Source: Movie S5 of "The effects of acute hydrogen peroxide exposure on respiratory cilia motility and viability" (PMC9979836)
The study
The author incubates pieces of freshly isolated mouse trachea (C57/BL6) in hydrogen peroxide (H2O2) for 10 min, washes them, and examines cilia motility, cilia-generated flow and cell survival at set times up to 120 min afterwards.

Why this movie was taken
It gives representative examples at the 30 min time point. Four panels, each labelled with its dose: A, 0.1% H2O2; B, 0.2%; C, 0.5%; D, 1%. There is no sham panel; sham samples are in another movie. Live ciliated tracheal epithelium is imaged by DIC (63x oil objective, 37 °C) in L-15 medium, with no fluorescent marker; grey levels are optical contrast only. In the study, 0.50 µm microspheres were added to the medium to track flow. "30 mins" is time after treatment, not a running clock. Recordings were made at 30 fps (20 s) or about 300 fps (1 s); which was used here, and the playback speed, are not stated. Scale bars 10 µm.

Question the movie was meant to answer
What are the cilia and the surrounding fluid doing 30 min after each H2O2 dose, and does this differ between doses?

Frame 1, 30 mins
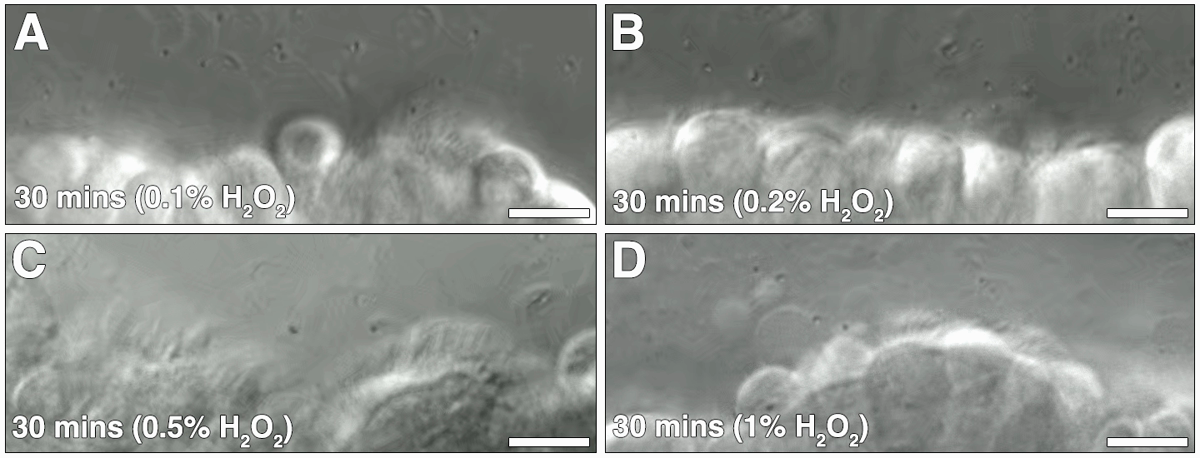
The mouse tracheal epithelium clears the airway with multiciliated cells, whose apical cilia are normally about 5 µm long and are seen here edge-on as a fringe facing the medium. Club cells, often dome-shaped, sit between them. In each cilium, dynein motors burn ATP to slide microtubule doublets, and coordinated effective and recovery strokes push fluid along the surface. H2O2 enters cells readily and oxidises protein thiols. From other work, it can also drain ATP, so it could stop the motors, disrupt membranes or kill the cells. The experiment asks which doses leave beating and flow intact 30 min after a 10 min exposure.

At this moment cilia survive as structures at every dose: clear fringes stand on the right-hand cells at 0.1%, on both cell groups at 0.5% and over the domed cells at 1%, while those at 0.2% look low and indistinct. The oxidant has therefore not stripped cilia wholesale. Rounded or blister-like profiles at the surface, including at 0.1%, may be injured cells or blebs, but club cells or dissection damage could look similar, and there is no sham panel here. Small particles in the medium, probably including microspheres, can report flow. One still cannot show whether any cilium is beating.

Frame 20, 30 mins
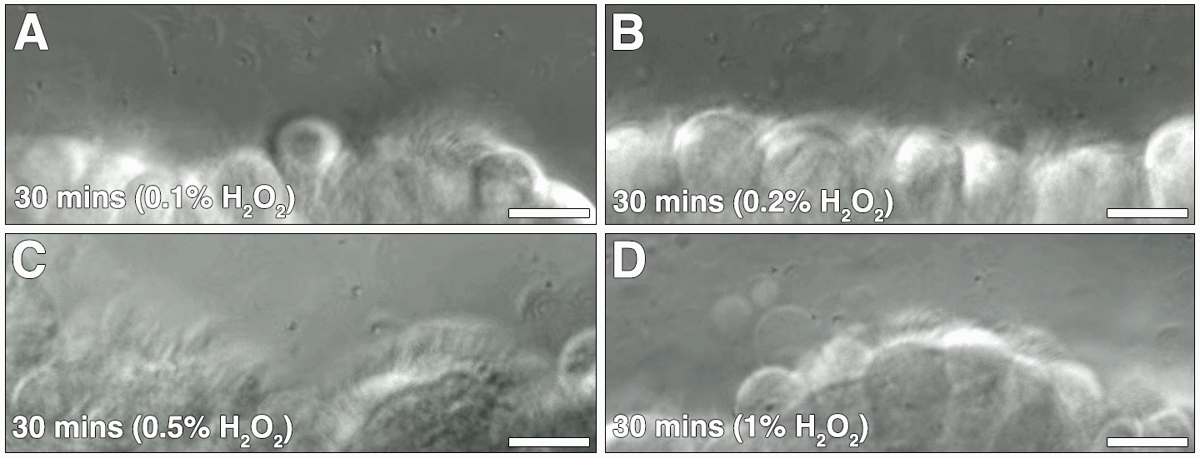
Ciliary motors are working at the two lower doses. At 0.2%, the cilia on the right-hand cells blur, lean and reappear at different angles, and the surface of the domed cells to their left flickers too, while the cell bodies beneath hold still. This means dynein is bending axonemes along much of this epithelium, and it corrects the impression that these cilia were merely low and indistinct. Several particles above them creep up to about 2 µm in the same direction, which suggests weak flow, although drift could contribute. At 0.1%, the outer part of the right-hand fringe changes from frame to frame above cells that stay put, as beating would do. Most particles there also move the same way along the tissue, typically by 1.5 µm and by up to 2.6 µm, while others jitter, so fluid is probably being moved at this dose as well.

At 1%, the fringe keeps nearly the same posture, the pale blebs stay put and a particle above the tissue only jitters, as expected from diffusion without flow. At 0.5%, the upright tufts change little, so any motion is weak. Probably oxidised axonemal proteins or depleted ATP stall the motors while leaving cilia standing. DIC cannot tell these causes apart or show whether the still cells are dead.

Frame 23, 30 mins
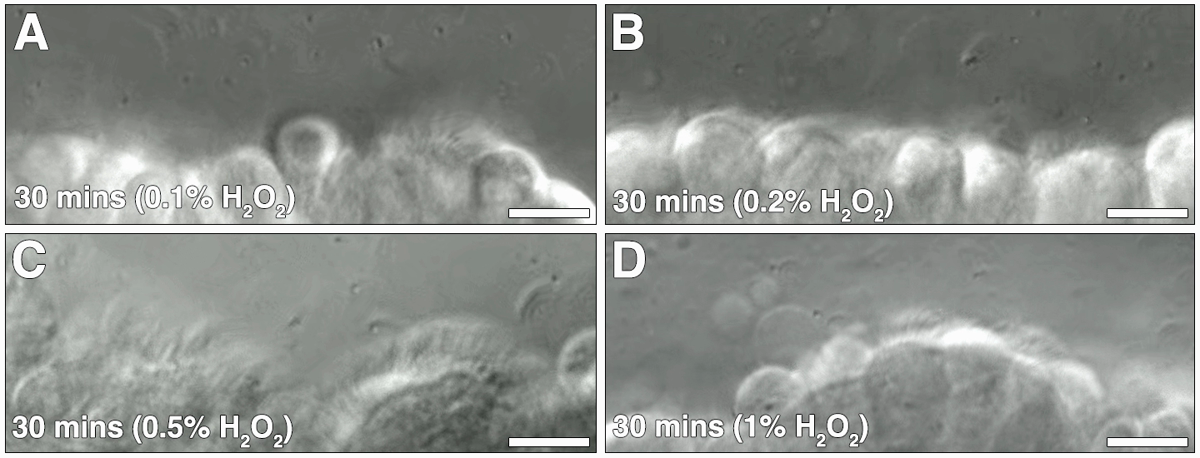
At 0.2% H2O2, dynein still drives large bends in the cilia of the right-hand multiciliated cell. Its tuft first stands beside the gap between cells, then leans over its own apical surface, and ends more upright and blurred near the gap, while the cell bodies stay still. The axonemes and their ATP supply therefore remain good enough for movement, but a few postures cannot show beat frequency or separate effective from recovery strokes.

Transport cannot be judged over so few consecutive frames. Particles at 0.2% and 0.1% typically shift by only 0.1–0.2 µm along the tissue. At the pace of the preceding interval they would cover only a few tenths of a micrometre here, no more than their random jitter. The small shift is therefore no sign that beating pumps poorly.

At 0.1%, the outer fringe keeps changing texture from one frame to the next, consistent with beating of small visible amplitude. At 0.5% and 1%, the cilia remain standing with no clear stroke, and the particle at 1% still only jitters, again consistent with stalled motors, though not proof of cell death.

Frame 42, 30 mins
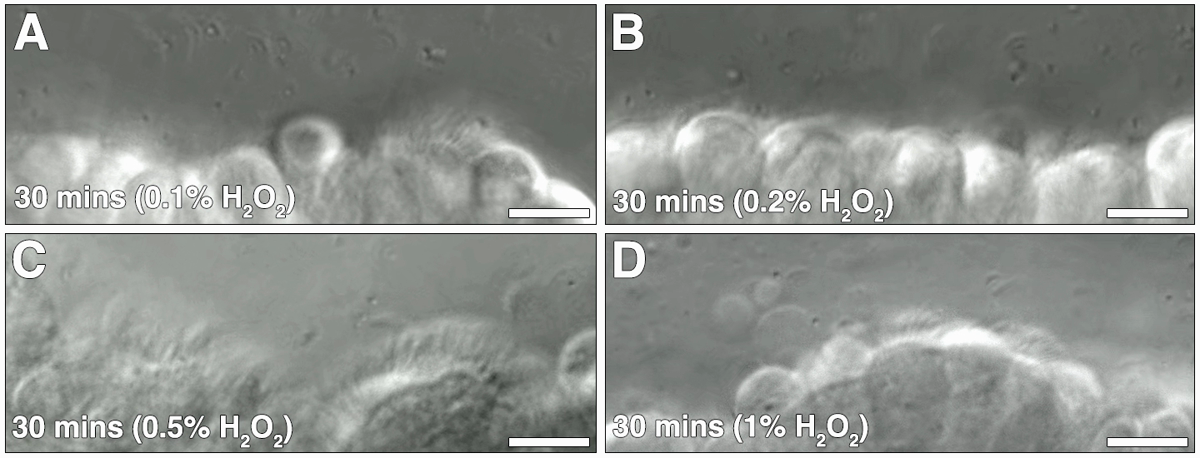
At 0.2% H2O2, the multiciliated cells are now clearly moving fluid as well as their cilia. A loose clump in the medium travels about 5 µm toward the right-hand cells in steady small steps, and other particles move the same way by 1–4 µm. That argues against random diffusion. The tuft beside the gap is repeatedly blurred and re-angled while the cell bodies stay fixed, so dynein-driven beating is the likely pump. Slow bulk drift could add to it, and speed in real time cannot be calculated without the frame rate.

At 0.1%, the right-hand fringe also changes its lean. Every particle that could be followed there advances along the tissue in one direction, by 0.7 to about 4 µm, so directed flow exists at this dose too.

At 0.5% and 1%, cilia stay standing without an obvious stroke. A rounded body beside the tissue at 0.5% fades, probably by leaving focus, while the particle at 1% shifts little. Motor failure therefore still seems to precede loss of the cilium itself, with the cause unresolved.

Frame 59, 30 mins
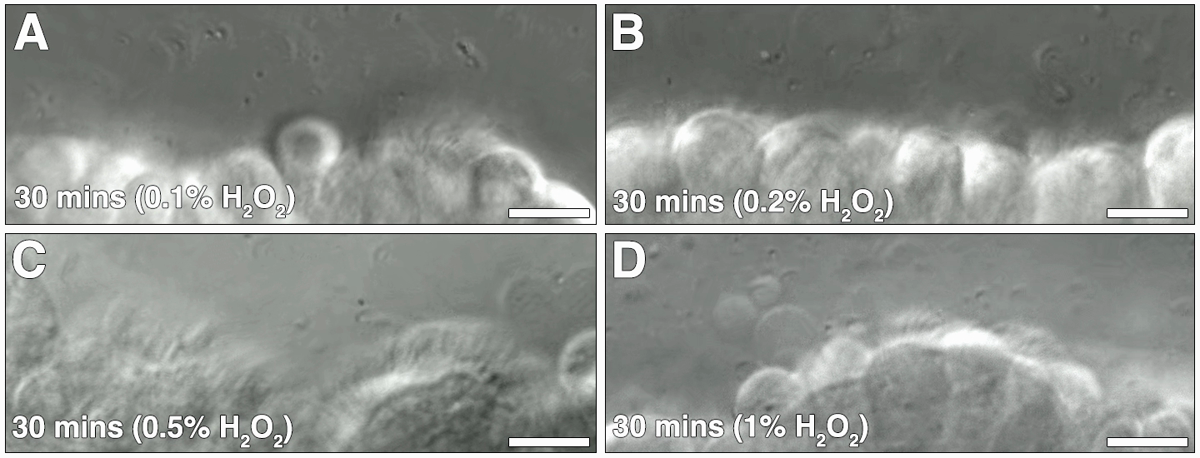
At 0.1% H2O2, the multiciliated cells continue to be accompanied by directed flow. A particle clump above the right-hand fringe advances about 4 µm along the tissue, and the other particles followed there move 1–3 µm the same way. The outer part of the fringe beneath keeps changing from frame to frame, which fits beating, but single strokes are not resolved.

At 0.2%, dynein keeps cycling the cilia. The tuft beside the gap stands up, drops out of view and stands again, while two well-separated clumps travel 4–5 µm in the same direction. Such shared, sustained motion suggests that beating is coordinated enough to pump, although bulk drift could still contribute.

At 0.5%, a particle shifts only about a micrometre and the cilia hold their posture. The rounded body beside them regains its outline, supporting defocus rather than lysis. At 1%, a particle pair tumbles and wanders 1–2 µm above an unchanged fringe, consistent with diffusion and slight drift. Transport therefore appears to fail between 0.2% and 0.5% in these examples, probably because the motors stall.

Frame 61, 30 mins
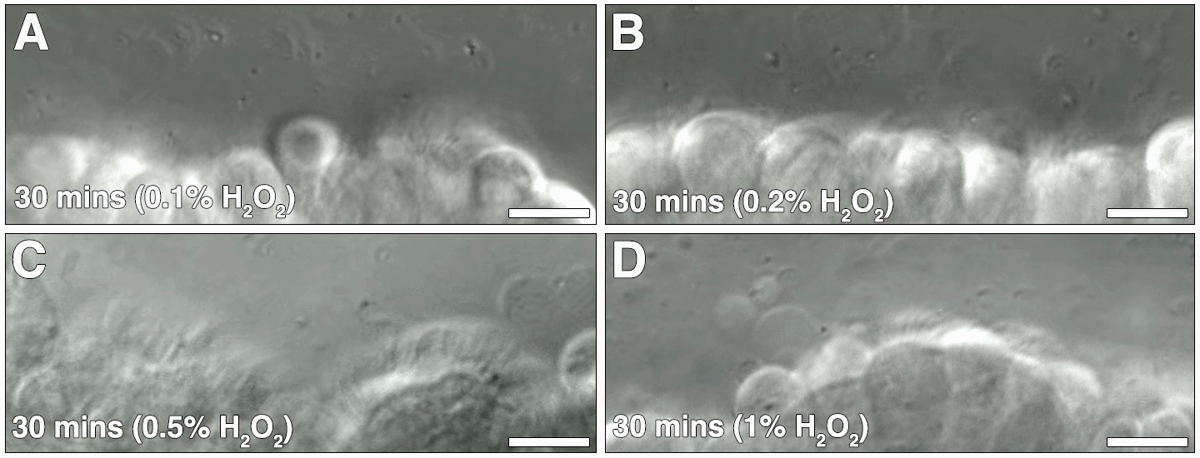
At 0.2% H2O2, multiciliated cells keep bending their cilia. The tuft beside the gap goes from upright to splayed over the neighbouring apical surface, veiling its bright rim, while the cell bodies hold position. Dynein is therefore still powered. Two separated clumps each shift by about 1 µm or less, in the same direction as before. Only two frame steps have passed, so this is no slower than the earlier advance and gives no sign that pumping has weakened.

At 0.1%, the clump that advanced earlier mainly turns and shifts less than about 1 µm, and the particles together move 0.2 µm on average along the tissue. Over so short a step, random jitter is as large as the flow, so this neither adds to nor weakens the case for directed flow.

At 0.5%, the particle above the standing cilia loses contrast but stays within about 1 µm, so it still reports little transport. At 1%, the particle pair only jitters above unchanged cilia. The dose contrast in motility still holds, most clearly between 0.2% and the two higher doses.

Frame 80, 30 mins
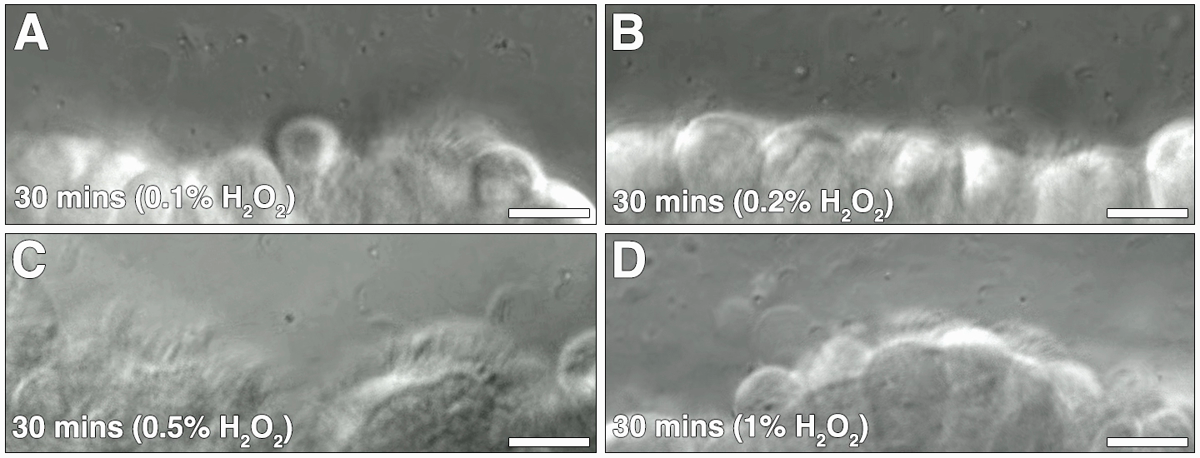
At 0.2% H2O2, the multiciliated cells are again associated with sustained fluid transport. Three separated particles move toward and over the right-hand cells, by about 2.5 to 4 µm, and one leaves focus on the way. This is the same direction and a similar pace as before, so pumping is steady rather than fading. The particle nearest the surface does not clearly outrun the others, so bulk drift could still add to the flow. Dynein keeps cycling the cilia: the tuft beside the gap goes from upright to spread, and separate ciliary shafts end up visible over the neighbouring apical surface.

At 0.1%, the fringe texture keeps shifting. The clump above it continues along the tissue by about 3–4 µm, while some particles farther from that fringe hardly advance, so the flow is directed but uneven across the field.

At 0.5%, a particle comes into focus between the two cell groups and then stays within about 1 µm, while the cilia beside it keep their posture. This second local flow reporter also shows little transport. At 1%, the cilia also stand unchanged, so the contrast with 0.2% still fits stalled motors on intact cilia.

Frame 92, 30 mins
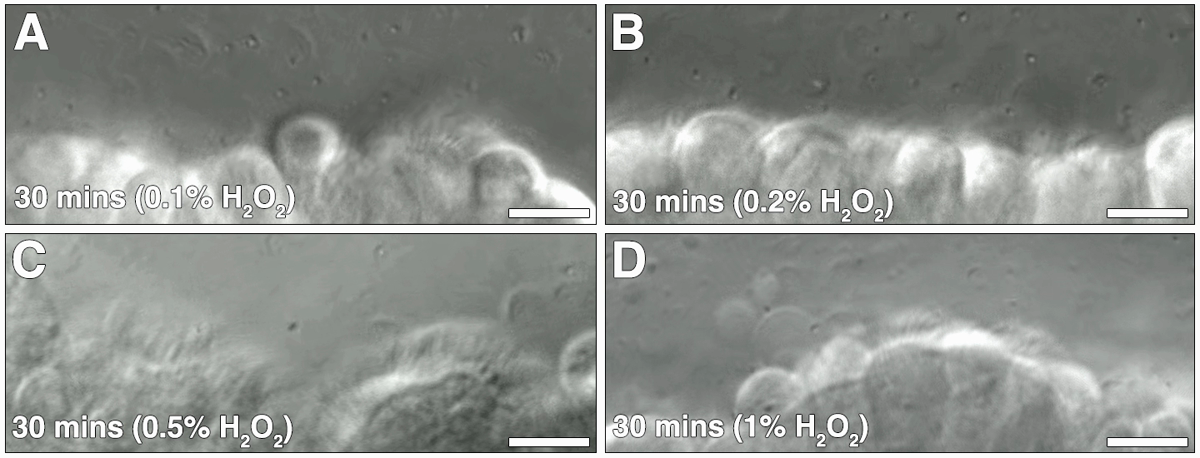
At 0.2% H2O2, the motors of the multiciliated cells are still cycling: the tuft beside the gap rises over the neighbouring apical surface, blurs and ends lower, while the cell bodies stay fixed. A clump well above the tissue keeps advancing by about 2–3 µm toward the right-hand cells. Its steady progress supports continued pumping, although background drift could still contribute.

At 0.1%, fluid is also being carried. All the particles followed above the tissue move the same way, typically by nearly 2 µm, and the clump over the right-hand fringe goes on by about 2 µm. The outer fringe beneath shifts only subtly, so beating is inferred partly from this flow.

At 1%, the medium tells a different story. One particle drifts about 1 µm and fades from focus, another only jitters, and a third wanders up to 2 µm. These unshared paths fit diffusion above cilia that show no clear stroke.

At 0.5%, the particle between the cell groups again moves only about 1 µm; softer ciliary detail there probably reflects image quality, not loss of cilia.

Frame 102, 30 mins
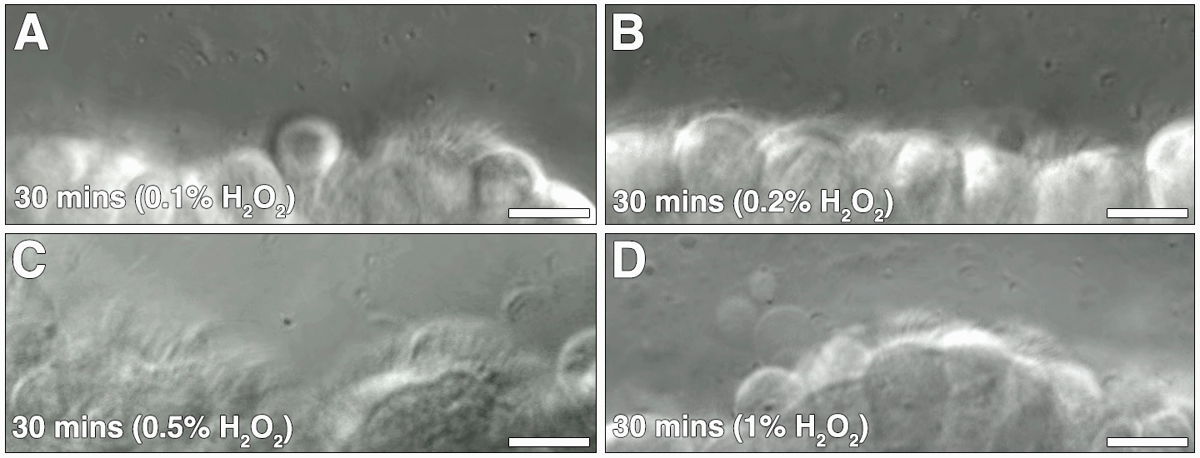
At 0.2% H2O2, dynein keeps driving the cilia of the right-hand multiciliated cell through different postures. The tuft beside the gap goes from an indistinct blur to a bundle drawn close to the gap. It then fans out, stands as separate shafts and ends leaning over its own apical surface, while the cell bodies stay fixed. Pumping continues with it: one clump shifts only about 1 µm, but every particle followed advances in the same direction, typically by 1.5 µm and by up to 2–3 µm, at the pace of the earlier, longer intervals.

At 0.1%, fringe shafts become clearer and lean slightly differently, consistent with weak beating. Particles again move along the tissue by about 1 µm, and one close to the fringe by about 4 µm, which favours the cilia as the source of flow.

At 1%, a particle above the fringe rises about 2 µm away from the tissue, a second wanders about 1 µm and a third nearly holds position. The cilia beneath do not change posture, so diffusion explains this better than beating.

At 0.5%, the cilia also hold their posture and the nearby particle moves about 1 µm or less.

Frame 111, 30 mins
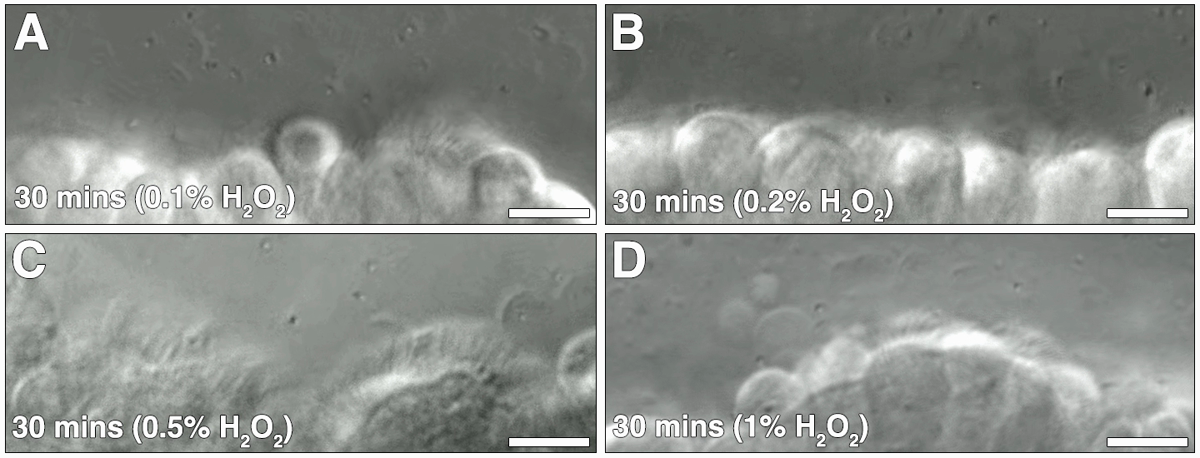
At 0.2% H2O2, dynein keeps carrying the cilia of the right-hand multiciliated cell through repeated bends. Its tuft first leans over its own apical surface and blurs. It then stands as separate upright shafts near the gap, and ends low and indistinct while the cell bodies keep their place. A visible recovery to upright followed by another loss of posture fits continued cycling better than a one-way collapse, though stroke phase and frequency remain unreadable. The particles above change height and focus, but all of those followed also advance in the usual direction, by about 0.6–1.8 µm, so fluid is still being pumped.

At 0.1%, the right-hand fringe softens from distinct, leaning shafts into a blur. Beating could do this, but defocus could too. Most particles there advance about 1 µm the same way, which favours beating.

At 0.5%, the particle between the cell groups shifts less than about 1 µm and the cilia stay standing. At 1%, the particle above the fringe wanders back and forth within about 1 µm, without repeating its earlier rise, which favours diffusion over flow. Cilia there hold their posture, consistent with stalled motors on structurally retained axonemes.

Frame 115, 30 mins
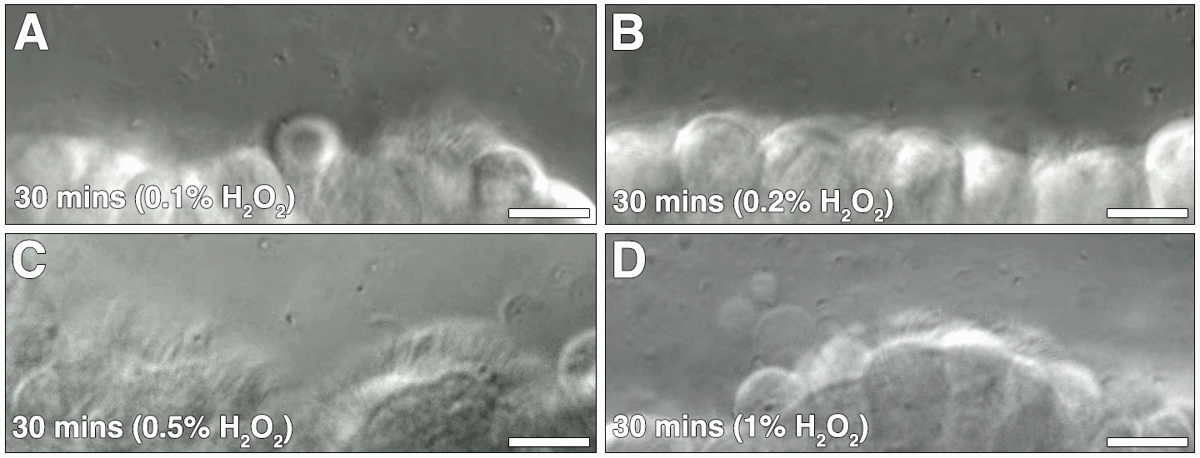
At 0.2% H2O2, dynein bends the cilia of the right-hand multiciliated cell back out of the low posture in which they last ended. The tuft beside the gap begins as an indistinct haze, resolves into separate shafts over its own apical surface, blurs again and ends as a leaning fringe, while the cell bodies stay fixed. This recovery argues against a permanent collapse and shows that the axonemes still have usable ATP. Transport keeps its pace: over these few frames the particles advance about 0.4 µm on average and the clump above the tissue about 1–1.5 µm, in the same direction as before.

At 0.1%, the right-hand fringe regains some shaft detail after its earlier blur, which fits weak beating but could also be refocusing. Nearly all particles followed there edge along the tissue, by about 0.6 µm on average, so directed flow continues as well.

At 0.5% and 1%, the cilia hold their posture and the nearest trackable particles shift by less than about 1 µm, in no shared direction. That remains consistent with stalled motors on retained cilia, though it does not show whether the cells are alive.

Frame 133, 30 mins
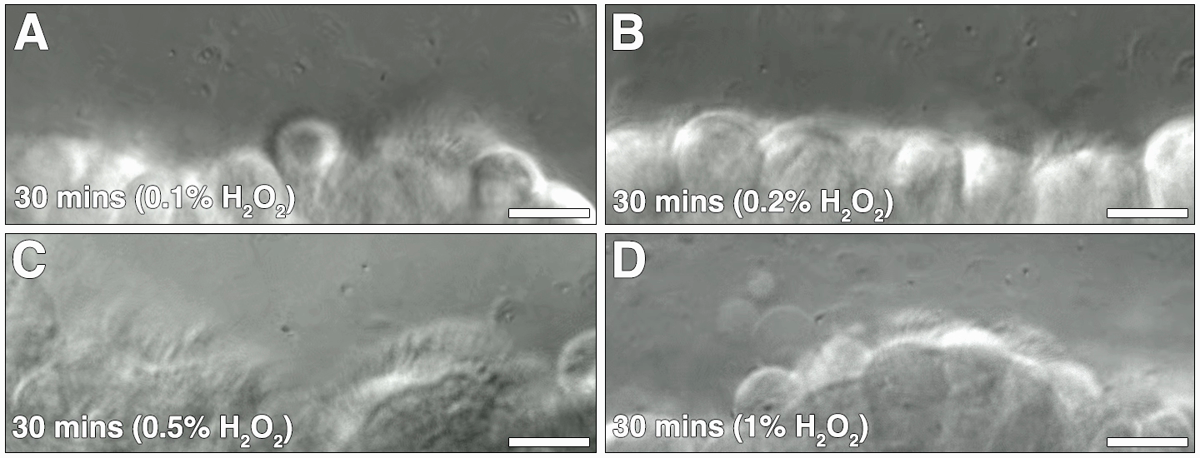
At 0.2% H2O2, the multiciliated cells continue to combine beating with clear fluid transport. A clump above the tissue advances about 2.5–3 µm toward the right-hand cells, and a neighbour moves the same way before leaving focus. A particle closer to the surface appears to cover about 4 µm. That faster near-surface movement would favour pumping by the cilia over uniform bulk drift, but it rests on one particle that is lost in some frames. The tuft beside the gap passes from leaning shafts through an indistinct haze and stands again as separate shafts, so dynein remains powered.

At 0.1%, the fringe changes subtly but never settles into a fixed posture, and the few particles that could be followed throughout move about 2 µm along the tissue, a pace close to that at 0.2%.

At 1%, two neighbouring particles shift about 1–1.5 µm in different directions and change places vertically above standing cilia, as diffusion would produce. At 0.5%, the cilia also hold their posture and the particle between the cell groups moves about 1 µm. The rounded body there shifts about 2 µm and looks more compact, probably a loose body drifting through focus.

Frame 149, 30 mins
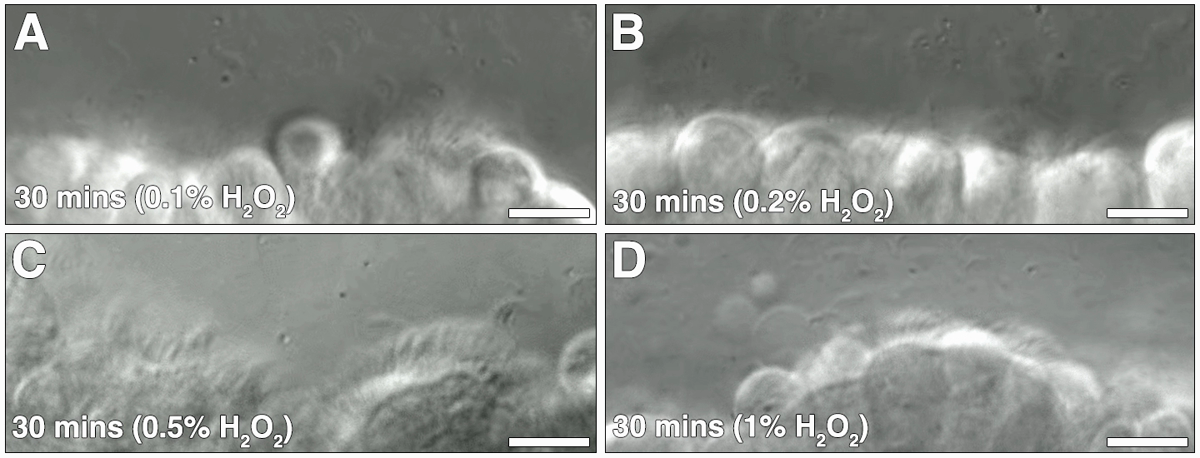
At 0.2% H2O2, the multiciliated cells again sit beneath directed transport. Three well-separated particles move about 2–4 µm toward and over the right-hand cells. One also sinks toward the tuft before it is lost. Dynein keeps re-bending the cilia: the leaning shafts beside the gap pass through an indistinct blur and end as a hazy, more upright fringe, while the cell bodies stay fixed. A fainter particle closer to the surface shifts only about 1 µm, so the faster near-surface motion I used to favour pumping over bulk drift is not repeated. Bulk drift may add to the pumping, but their shares cannot be separated.

At 0.1%, the fringe changes are again subtle, but all the particles followed above the tissue advance the same way by 1–3 µm. Directed flow therefore persists, with beating as its likely source.

At 1%, two particles stay within about 1 µm above cilia that hold their posture. At 0.5%, the particle between the cell groups likewise barely moves before fading, and the cilia stay standing. Both fit stalled motors and little flow.

